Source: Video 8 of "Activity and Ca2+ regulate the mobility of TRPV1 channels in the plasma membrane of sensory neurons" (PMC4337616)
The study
The authors use TIRF microscopy of mouse dorsal root ganglion neurons and cultured cell lines to record the activity and movement of TRPV1, a calcium-permeable channel opened by capsaicin, and ask whether its mobility is regulated.

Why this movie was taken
It is part of a survey of TRPV1-GFP mobility by particle tracking. A living HEK293T/17 cell, transiently transfected for low expression of TRPV1-GFP, is filmed without voltage clamp; no capsaicin is mentioned for this movie. Single panel, greyscale: bright spots are TRPV1-GFP fluorescence near the coverslip (about 100 nm depth). No calcium dye is described for this tracking. Images for this analysis were background-subtracted, averaged over five frames and spot-enhanced. Coloured lines are trajectories found by the u-track software; the meaning of individual colours is not stated. 200 frames at 33 frames per second (about 30 ms apart); printed clock 0.00 to 6.03 s. Scale bar 5 µm.

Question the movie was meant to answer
How do TRPV1-GFP spots behave over several seconds in the membrane of a living cell, and how do they compare with one another?

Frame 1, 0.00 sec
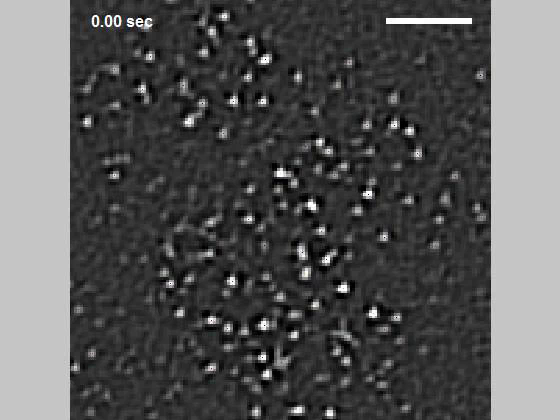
TRPV1 is a cation channel built from four subunits around a central pore. It is known to open to capsaicin, heat and acid, letting in calcium and sodium; in pain-sensing neurons this triggers firing. HEK293T/17 cells are generally used as a host with little or no TRPV1 of their own, so the channels followed here are essentially the introduced TRPV1-GFP, up to four GFPs per tetramer. With no capsaicin mentioned, most channels are probably closed, but GFP reports where a channel is, not whether it conducts. The experiment asks whether channels diffuse freely in the fluid bilayer or are held back, for example by cytoskeleton, scaffolds or membrane domains, and whether all behave alike.

At this moment the low-expressing cell carries TRPV1-GFP as scattered, mostly separate puncta across its coverslip-facing surface, sparse enough to follow individually. The puncta differ in brightness, which could reflect channel number, unresolved neighbours, bleached GFPs or depth in the evanescent field. A few faint signals are drawn out into short streaks: possibly channels moving during the five-frame average (about 150 ms), or channels in tubules of ER or vesicles just beneath the membrane. No tracks have built up yet, so mobility is still unknown.

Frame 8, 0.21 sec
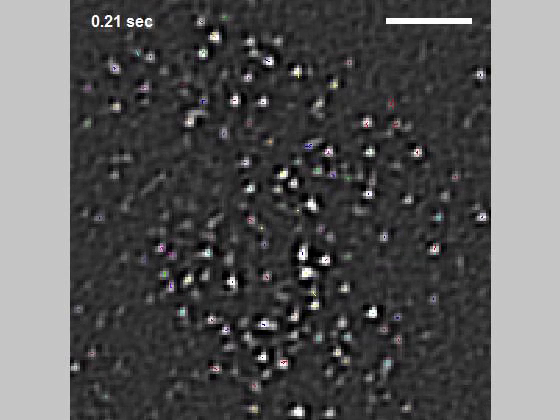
TRPV1-GFP already splits into puncta that hold position and signals that shift or change shape within a fifth of a second. Many of the brighter puncta near the middle of the footprint stay put, and their first tracks are dots or short dashes no wider than the spot. These channels may be tethered or caged, but the interval is too short to say: a protein diffusing at 0.1 µm²/s would move only about 0.3 µm, roughly one spot width, and the five-frame averaging hides smaller, faster steps.

Elsewhere, the curved streaks at the lower left break up, another streak near the bottom condenses into a compact punctum, and a faint new line appears farther left. Such quick remodelling fits fast-moving channels smeared by the averaging, or perhaps ER tubules or vesicles shifting under the membrane. Several puncta also dim, which could be bleaching, blinking, departure from the evanescent field or faster movement; dimming alone does not show channel removal.

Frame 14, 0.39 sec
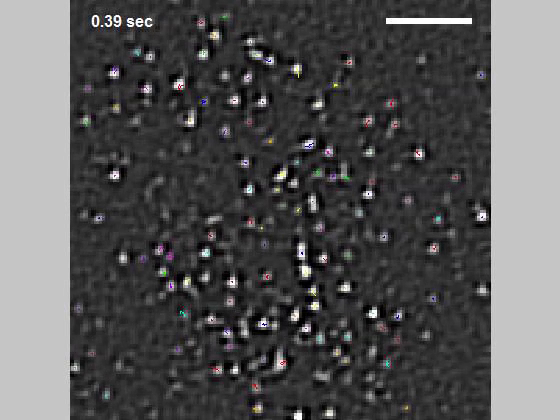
TRPV1-GFP continues to show a mixed population, and the stationary class now looks sturdier. The two bright neighbours near the centre of the footprint and many other puncta keep their places, with tracks still confined to about a spot width. This fits tethered or caged channels, although slow free diffusion is not yet excluded. A few others wander slightly farther, such as one at the left flank whose track lengthens to a few tenths of a micrometre.

Other TRPV1-GFP signals turn over quickly. A faint site at the upper left brightens into a compact punctum within about 0.1 s, and another appears near the right edge while one higher up fades. A fast channel that slows or stops would sharpen this way, but vesicle arrival, movement in depth or blinking could too. The faint line on the left, almost 3 µm long, also disperses; it is too long for one membrane channel diffusing normally during the averaging, so a tubule or several aligned channels is likelier.

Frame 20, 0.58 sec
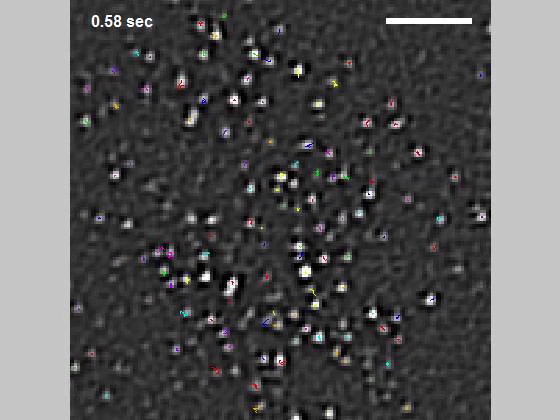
TRPV1-GFP signals now meet and separate in places, while much of the population stays confined. Left of the cell's centre, a dim punctum about 1 µm below a brighter one fades as signal fills the gap, and by 0.48 s an elongated, much brighter spot sits beside the upper one, weakening slightly by 0.58 s. A mobile channel may have come alongside a slower one, but the peak looks brighter than the two together, so a third source, such as a vesicle nearing the membrane, is possible. Proximity below the optical resolution does not show binding.

The upper of the two bright central neighbours resolves into two puncta, so my earlier reading of it as one stationary source was too simple. The lower one remains nearly fixed, as local confinement would predict.

Lower down, a bright tracked punctum fades within about 0.2 s as its track lengthens, suggesting that a channel can pause and then move, although bleaching or a change in depth could also dim it.

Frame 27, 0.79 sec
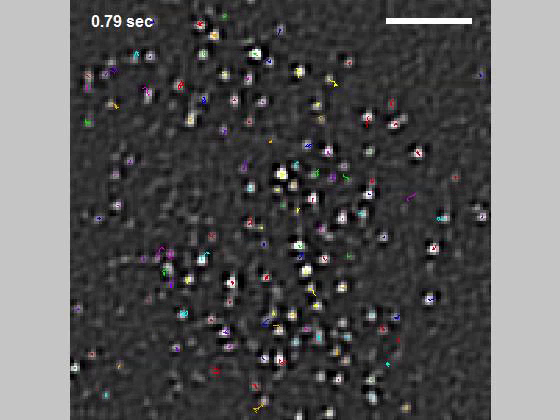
The TRPV1-GFP encounter left of the cell's centre proves brief. By 0.67 s the elongated signal has resolved into a compact bright punctum above and a dim one about 1 µm below, so two sources probably overlapped and parted without lasting binding. The extra brightness at their peak remains unexplained.

The slow and fast classes also diverge further. The bright central punctum and many others stay within about a spot width, now for most of a second, which strengthens the case for restraint. On the right flank, by contrast, a faint TRPV1-GFP punctum leaves a track of roughly 0.6 µm within 0.2 s while its signal is lost. If this is ordinary diffusion, it implies several tenths of a µm²/s, though a single displacement gives only a rough estimate.

Holding still does not guarantee persistence: a bright punctum left of the former pair disappears within about 0.1 s, while new puncta sharpen near the lower right. Release from a pause, bleaching and movement in depth all remain possible.

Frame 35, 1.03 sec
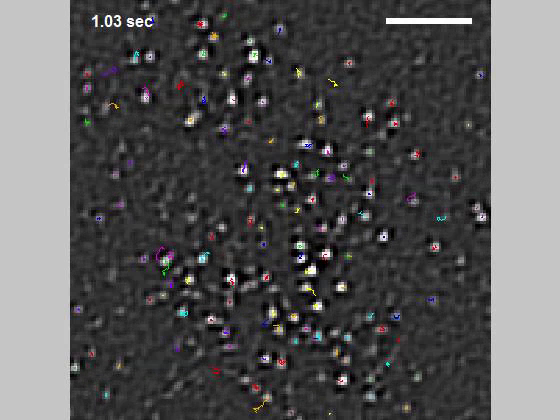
TRPV1-GFP keeps its mixed mobility, with long-held puncta beside signals that come and go. Below the cell's centre, a punctum sharpens by about 1.00 s next to the track of the one that faded while moving, but it sits on its own track, which has stayed within about a spot width since roughly 0.5 s. A second, locally held source is therefore likelier than the earlier channel slowing again. On the right flank, a faint punctum has reappeared and its track curls back on itself, so the loss I noted there was temporary. Such turning suits random diffusion better than directed transport.

The pair left of the cell's centre brightens again at its lower member around 0.91 to 0.94 s, then weakens, so repeated visits by mobile channels or fluctuations in depth are likelier than stable binding.

Many central puncta still hold position; the bright central one is drawn out around 0.9 s and compact again by 1.03 s, as if a neighbour had passed or its channel had shifted within its confines. Confinement does not protect the signal, though: an isolated bright punctum on the lower right flank fades by about 1.00 s without a long track, consistent with bleaching, blinking, movement in depth or untracked escape.

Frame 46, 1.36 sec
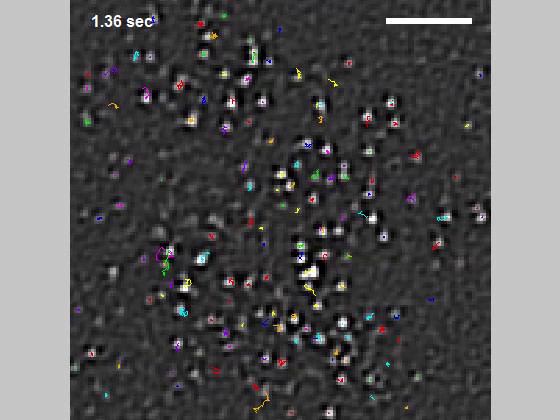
TRPV1-GFP continues to alternate between compact, nearly fixed puncta and blurred or missing signal, and the fixed state now appears reversible. Right of the cell's centre, a punctum fades and then sharpens again by 1.30 s about 0.4 µm away, as expected if a channel paused, moved and paused again, though a different channel could have been linked to the track. Left of centre, a diffuse smear condenses by 1.15 s into a punctum that holds its place through 1.36 s, consistent with a mobile channel slowing or being captured.

Other signals argue against reading every loss as motion. At the upper left, TRPV1-GFP returns to an existing compact track; blinking, depth changes or repeated occupation of one site would fit. On the upper right flank, a long-confined punctum vanishes by 1.36 s without a long track.

The nearly fixed central punctum becomes elongated, probably because a second source has come alongside; binding cannot be inferred.

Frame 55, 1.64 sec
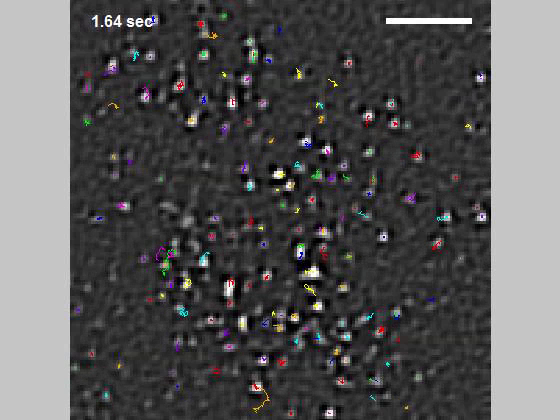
TRPV1-GFP channels keep pausing and moving, and some pauses prove short. The punctum right of the cell's centre that had re-sharpened by 1.30 s is lost by about 1.52 s, so if it was a captured channel, the hold lasted only about 0.2 s; bleaching or a depth change could also end it. Near the lower edge, a track already over 1 µm long now reaches a site with its own compact track, where a punctum sharpens. A mobile channel may have slowed there, perhaps at a reusable trapping site, although linking errors are possible.

Close encounters recur among slower channels. Just above the bright central punctum, two neighbours blend into one elongated signal. To their lower left, another confined punctum lengthens and brightens from about 1.55 s, probably as a second source arrives. A faint streak about 1.5 µm long appears near 1.52 s and then disperses, again suggesting a tubule or several blurred channels. The central punctum stays elongated but fixed.

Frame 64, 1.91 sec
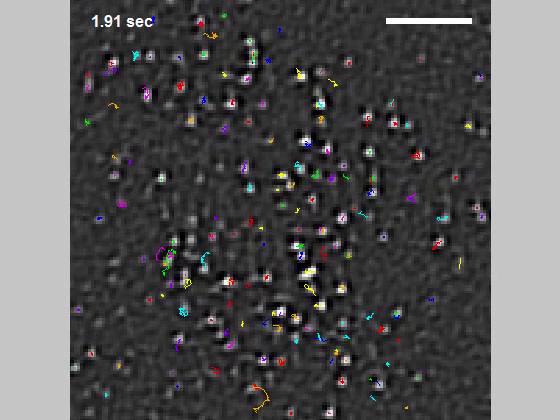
TRPV1-GFP keeps its mix of held and mobile channels, while several close encounters and pauses end. The lengthened punctum at the left of the lower centre shrinks back to its upper half from about 1.82 s and dims, while the remaining source stays near its track. This weakens the case for lasting binding, although bleaching of one source would look similar. Below it, a confined bright punctum disappears by 1.88 s without a long track. Near the lower edge, the channel that seemed to slow on an existing site dims by 1.91 s, so that hold was also limited.

On the lower right flank, a TRPV1-GFP punctum sharpens around 1.82 s and is gone by 1.88 s, leaving a nearly straight track of about 0.7 µm. So brief a path cannot distinguish directed transport from diffusion. Left of centre, a hooked streak disperses by 1.82 s, again suggesting a tubule or blurred channels. Many other puncta remain nearly fixed.

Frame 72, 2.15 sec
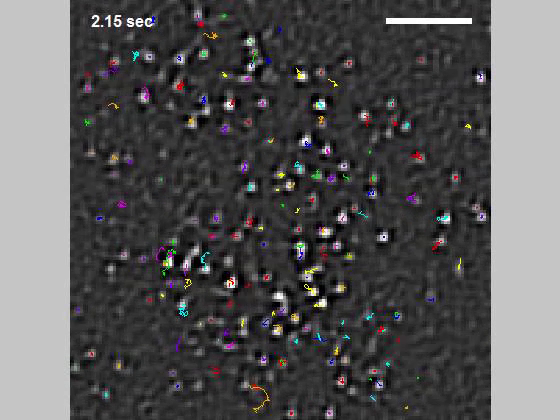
TRPV1-GFP's held state loosens at one of the brightest sites. The elongated central signal, in place for nearly two seconds, weakens by about 2.00 s and resolves into a faint upper part and a compact punctum at its lower end, which starts its own track and strengthens by 2.15 s. It therefore contained at least two sources, one of which stays. A punctum also sharpens about 1.1 µm below, on an existing track, by 2.12 s. The source lost from the upper part may have been released and recaptured there, but bleaching or movement in depth at one site and a separate arrival at the other would look the same. Long confinement therefore need not mean permanent anchoring.

To the lower left of this site, a second source brightens about 0.8 µm above a confined punctum by 2.03 s, then becomes a short arc by 2.15 s as the original weakens, suggesting movement or another brief encounter. Farther left, a streak about 1.5 µm long forms within about 0.1 s, near where the hooked one dispersed. Its recurrence makes a tubule beneath the membrane somewhat likelier, though mobile channels blurred by the averaging remain possible. Many other puncta still hold position.

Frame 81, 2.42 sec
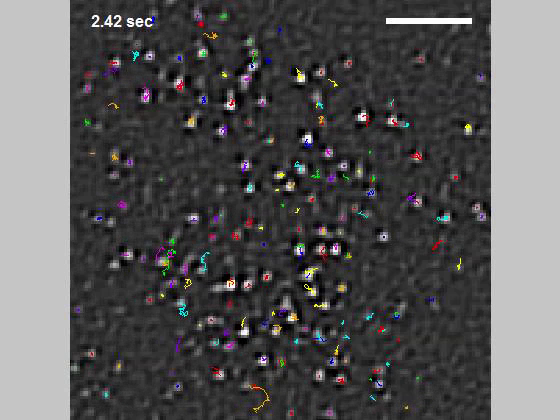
TRPV1-GFP keeps exchanging between held and mobile states, and some holding sites seem to be used more than once. Right of the centre, a punctum sharpens by about 2.27 s, and by 2.36 s a neighbour about 0.85 µm away lights up on an older track that had been mostly empty since about 1.5 s. Farther left, another comes back on an old track by 2.42 s. Recapture in a lasting trap would do this, and so would blinking of a channel that never left.

Left of centre, a streak over 1 µm long forms by 2.24 s, then its tail fades, leaving one compact punctum at its upper end. A channel moving and then slowing could look like this, but that length within the averaging time needs unusually fast diffusion, so a vesicle or tubule remains plausible. The short arc disperses by 2.36 s as confined neighbours persist, favouring a passing source over stable binding.

Losses continue too: an upper punctum, bright from about 1.8 s, largely disappears by 2.30 s without a long track, so bleaching or movement in depth may explain it.

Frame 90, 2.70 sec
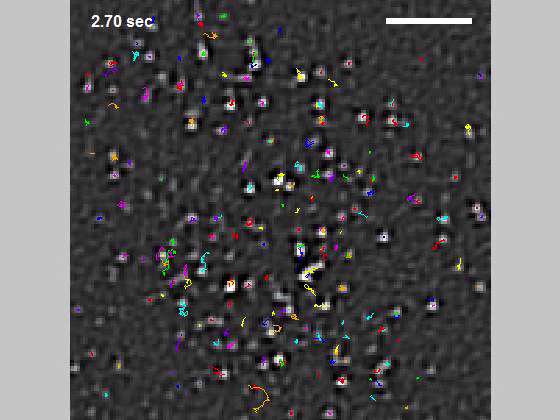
TRPV1-GFP loses several puncta while mobile signal gathers elsewhere, so the balance between held and moving channels stays dynamic. Right of centre, the two neighbours that had lit up by 2.36 s are lost within about 0.1 s of each other, the left one first, between roughly 2.5 and 2.65 s, while a punctum above them stays bright. Their hold lasted only about 0.2 to 0.3 s. A local release or a small membrane patch lifting from the coverslip could remove both, but losses slightly out of step also fit separate blinking, bleaching or escape.

Below them, the lower of two tracked puncta fades by 2.48 s. The upper then becomes an elongated, bright signal about 1.4 µm long by 2.55 s and keeps that shape through 2.70 s. A released channel may have joined its neighbour, although several aligned sources or a tubule would fit this persistence better than one blurred channel.

To its lower left, a faint signal bends and shifts over about 0.2 s, resembling a moving tubule or mobile channels. Near the lower centre, a punctum sharpens on an empty track by about 2.6 s, again suggesting recapture or blinking at a reused site.

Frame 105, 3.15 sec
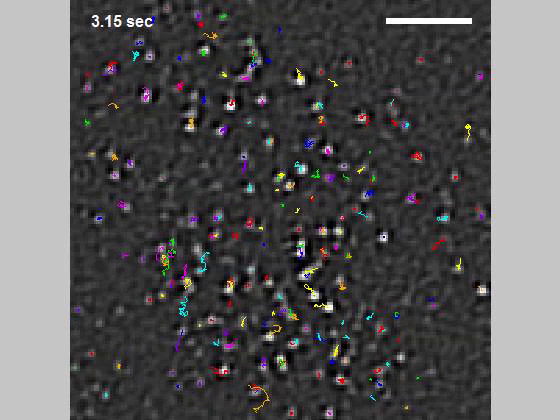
TRPV1-GFP signals return to some of the places they had left, but not to all. Of the two neighbours lost right of centre, the left one flickers back for about 0.1 s around 2.76 s, which argues against permanent bleaching there; blinking, movement in depth or a brief recapture remain possible. The right one's site stays dark, apart from a weak signal near 3.06 s, while a faint punctum about 1 µm above it brightens from 2.79 s and stays through 3.15 s. Sites this close together therefore behave separately.

Below them, a punctum returns to its old track by 2.91 s while the elongated signal above is still bright, and that signal shortens only by about 3.15 s. The order weakens my idea that a channel released there had simply joined its neighbour.

To the lower left, the bending signal sharpens by 2.79 s into separate puncta lined up over about 2 µm, which are joined by fainter signal at 2.91 s and weaken by 3.00 s. As several of them sit on tracks of their own, aligned channels are somewhat likelier than one moving tubule, though both could be present. On the lower right flank, a confined punctum disappears by 2.91 s without a long track, while many others hold position.

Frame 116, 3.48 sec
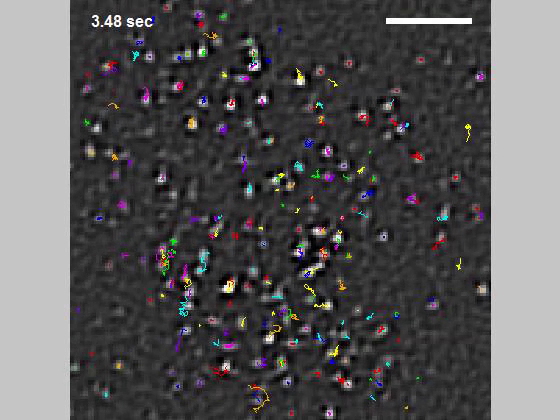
TRPV1-GFP repeats its cycle of holding, loss and return, and the site below and right of centre shows how reversible these states are. The punctum that had returned to its old track by 2.91 s fades from about 3.33 s and is gone by 3.48 s, while its lower neighbour remains. The signal above is drawn out again, already before that loss is complete, so transfer of one channel between the two sites is still not shown. Just above, a confined punctum stretches and settles about 0.3 µm lower, as a loosely held channel or its trap might.

Farther left, a long-held punctum brightens without leaving its track; a second source or movement closer to the coverslip could do this. At the upper left, a curved signal about 2 µm long condenses into closely spaced puncta, suggesting mobile channels slowing or a tubule shifting. A punctum also reappears on an old track on the lower right flank, again consistent with recapture or blinking.

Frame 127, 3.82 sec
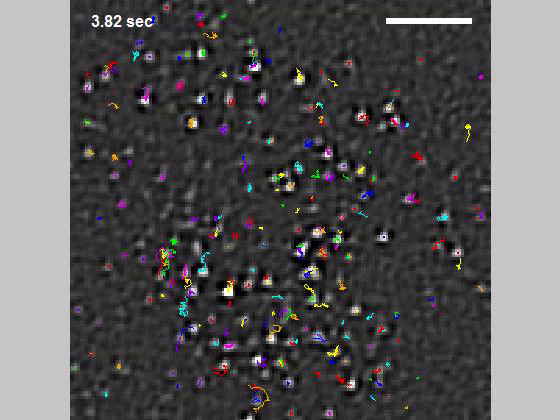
TRPV1-GFP still holds, fades and re-forms. Left of centre, a smear along an existing track sharpens at its lower end by about 3.70 s and stays there through 3.82 s, as if a mobile channel had slowed or been captured. Right of centre, the long-lived elongated signal shortens to about 1.2 µm by 3.6 s, but it stays roughly twice as long as a single spot, so more than one source, or a tubule, must still lie there.

Just below it, the neighbour that had outlasted its partner is gone by 3.82 s, while signal builds about 0.8 µm to its upper left from about 3.70 s. The two overlap in time, so a channel moving between sites is possible but unproven.

On the right flank, a punctum sharpens by 3.70 s near the end of an old track and stays, while two confined puncta below it are nearly lost. The brightest central punctum remains held.

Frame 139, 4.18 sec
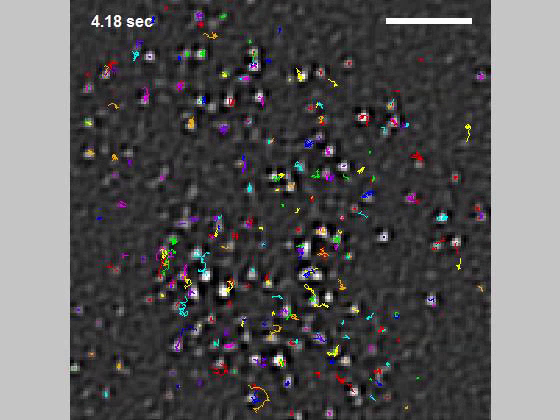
TRPV1-GFP goes on being held, lost and regained, and neighbouring sites now shine together where I had considered one channel moving between them. Below and right of the cell's centre, a punctum sharpens by 3.88 s about 0.9 µm from the signal that was building at 3.82 s, and both persist through 4.18 s. At least two sources are therefore present. The new punctum lies only about 0.5 µm from the site just lost, so a short shift of that channel would explain it more simply than my suggested transfer, though a fresh arrival is possible. The signal above them stays broad. Farther right, a punctum is bright only from about 3.85 to 4.1 s.

Left of centre, the punctum that seemed captured fades by about 4.0 s, ending a hold of roughly 0.3 s. By 4.18 s, puncta occupy both ends of its track, about 1.4 µm apart; one channel cannot explain both, so the site probably receives several channels, or the track links different ones.

Restraint also looks somewhat loose: a long-held bright punctum nearby shifts about 0.2 µm and stays compact, as if its channel, trap or vesicle had moved. At the right flank, a punctum returns to an old track by 3.94 s but is gone by 4.18 s.

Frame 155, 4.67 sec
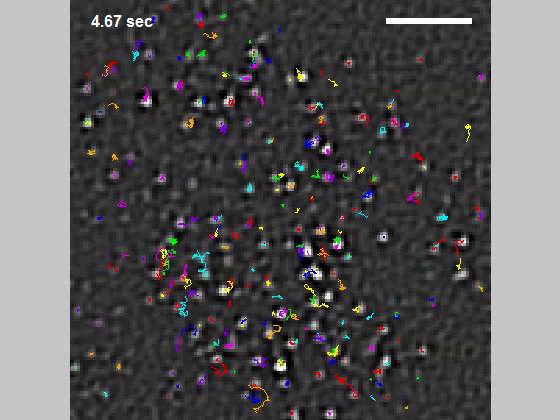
TRPV1-GFP channels still meet and part, but neighbouring puncta that share a region turn out to have different lifetimes. The pair below and right of the cell's centre stays lit through 4.67 s, about 0.8 s together at separate sites, so these are clearly two sources, both restrained. Left of centre, the puncta at the two ends of one track fade in turn, the upper by about 4.4 s and the lower gradually afterwards, as independent departure or bleaching would predict.

At the upper left, a second punctum sits about 0.9 µm from a held one at 4.52 to 4.58 s, then disappears as the held one brightens by 4.67 s. A mobile channel may have joined it, but this would need rapid diffusion, and depth changes remain possible.

Right of the lower centre, the punctum that had dimmed by 4.1 s brightens again by about 4.33 s within about 0.1 µm of its earlier place, stays bright for about 0.25 s, then dims as its track lengthens. Repeated holding at one site followed by release would fit, and so would blinking of one loosely held channel.

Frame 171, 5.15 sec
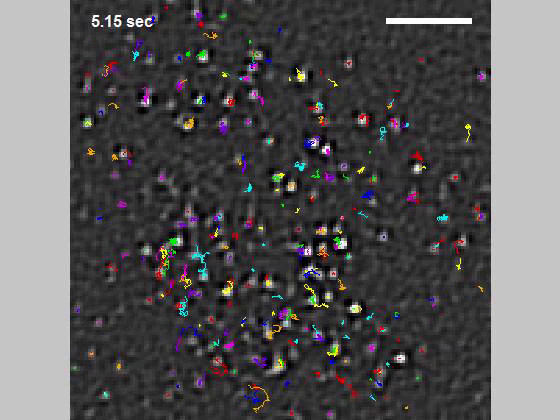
TRPV1-GFP's held sites keep losing and regaining signal, mostly independently of one another. Below and right of the cell's centre, the long-lived pair and the drawn-out signal above it stay in place through 5.15 s; the pair's upper member dims by about a third after 5.06 s. Another punctum several micrometres away dims over the same 0.1 s while nearer neighbours hold or brighten, so flicker, blinking or small depth changes fit better than one membrane patch lifting off.

At the lower centre, a long-held bright punctum stretches into an arc by 4.91 s and dims by about 5.12 s. This looks like loosened restraint, but a passing neighbour would also draw it out. To its upper right, the site that was bright near 3.9 and 4.4 s lights up a third time by 5.00 s and remains, as a reusable holding site or a blinking channel would. On the lower right flank a bright punctum stands by 5.15 s about 0.8 µm from a lost site; transfer is possible but unproven.

Farther up the right flank, a streak over 1 µm long at 4.91 s disperses by 5.15 s, again suggesting a tubule or blurred channels.

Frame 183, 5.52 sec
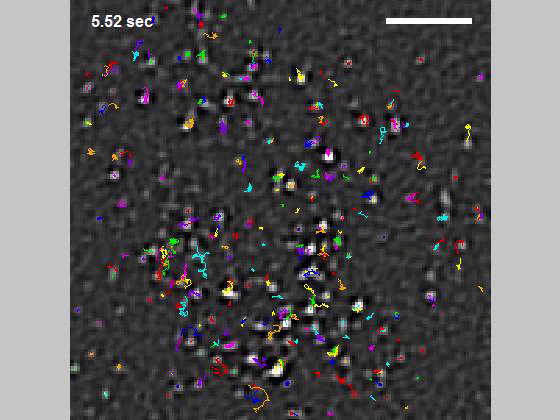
TRPV1-GFP stays in the group below and right of the cell's centre: the drawn-out signal and the pair beneath it are all present at 5.33 s, and the pair's upper member had regained its brightness by about 5.2 s. Its dimming was thus a flicker of about 0.1 s, not bleaching or escape. From about 5.4 s the upper member weakens for longer while the lower persists, so the two behave separately. The lower-centre punctum that had dimmed is also bright again by about 5.2 s, a few tenths of a micrometre along its arc, as a loosely held channel or a second source would allow.

Elsewhere, held states end. A bright punctum left of centre fades by about 5.33 s, and one right of centre is gone by 5.52 s, neither leaving a long escape path. Above centre, one of two neighbours fades while the other stays bright and settles about 0.3 µm lower, as loose restraint would allow.

New signals also appear on the right flank: a punctum sharpens near the lower part from about 5.33 s and remains, fitting slowing or arrival from depth, while a vertical streak higher up suggests a tubule or blurred channels.

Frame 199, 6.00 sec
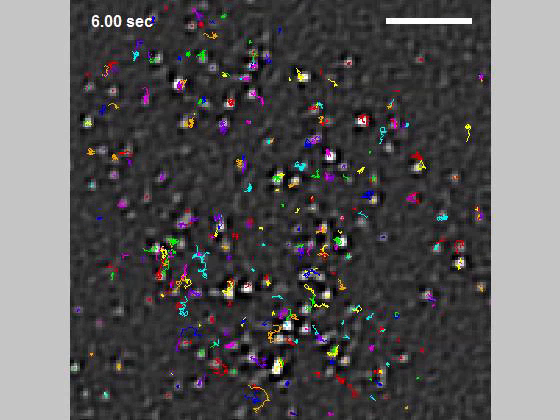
TRPV1-GFP ends the record as it began, with held and mobile channels side by side and individual sites changing state. In the group below and right of the cell's centre, the pair's weakened upper member is bright again by about 5.76 s while the lower fades, reversing their earlier order. Separate blinking, depth changes or occupancy could cause this, as could a channel moving between them.

A bright punctum to their lower right fades from about 5.85 s near its track. One of the brightest puncta in the record appears without a track at the lower edge of the field by 5.64 s and fades from about 5.82 s, as a vesicle passing close to the membrane or a briefly held cluster might. Others sharpen on existing tracks, one above the pair by 5.76 s and one on the right flank by 6.00 s, while that flank's vertical streak disperses.

Over six seconds, about half of the signals followed for 0.6 s or longer span less than 0.5 µm and under a tenth exceed 1 µm. About 70% of bright sites are lit one second later, against 20% for membrane just beside them. Local restraint with occasional release fits best, but fast channels blur and escape tracking, so held ones are probably overrepresented. The movie cannot identify the restraint or show whether channel opening changes it.

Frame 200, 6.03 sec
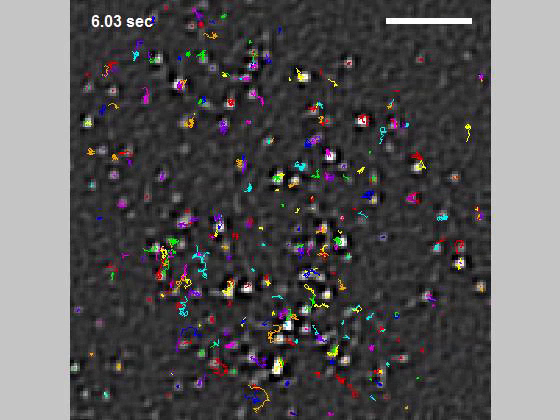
TRPV1-GFP does not visibly change its arrangement in this last 30 ms: the held puncta, including the drawn-out signal and the single bright member of the pair below and right of the cell's centre, stay in place, and the slight brightness differences elsewhere are no larger than flicker. This is too short to test restraint. Even a freely diffusing channel at 0.1 µm²/s would move only about 0.1 µm, and if the five-frame average is a running one, these two images share most of their data.

The evidence for restraint therefore rests on the whole six seconds, in which compact tracks persist beside a few longer, wandering ones. TRPV1 mobility differs between channels, and probably within one channel over time, although blinking, depth changes and linking errors could mimic some of the switching.

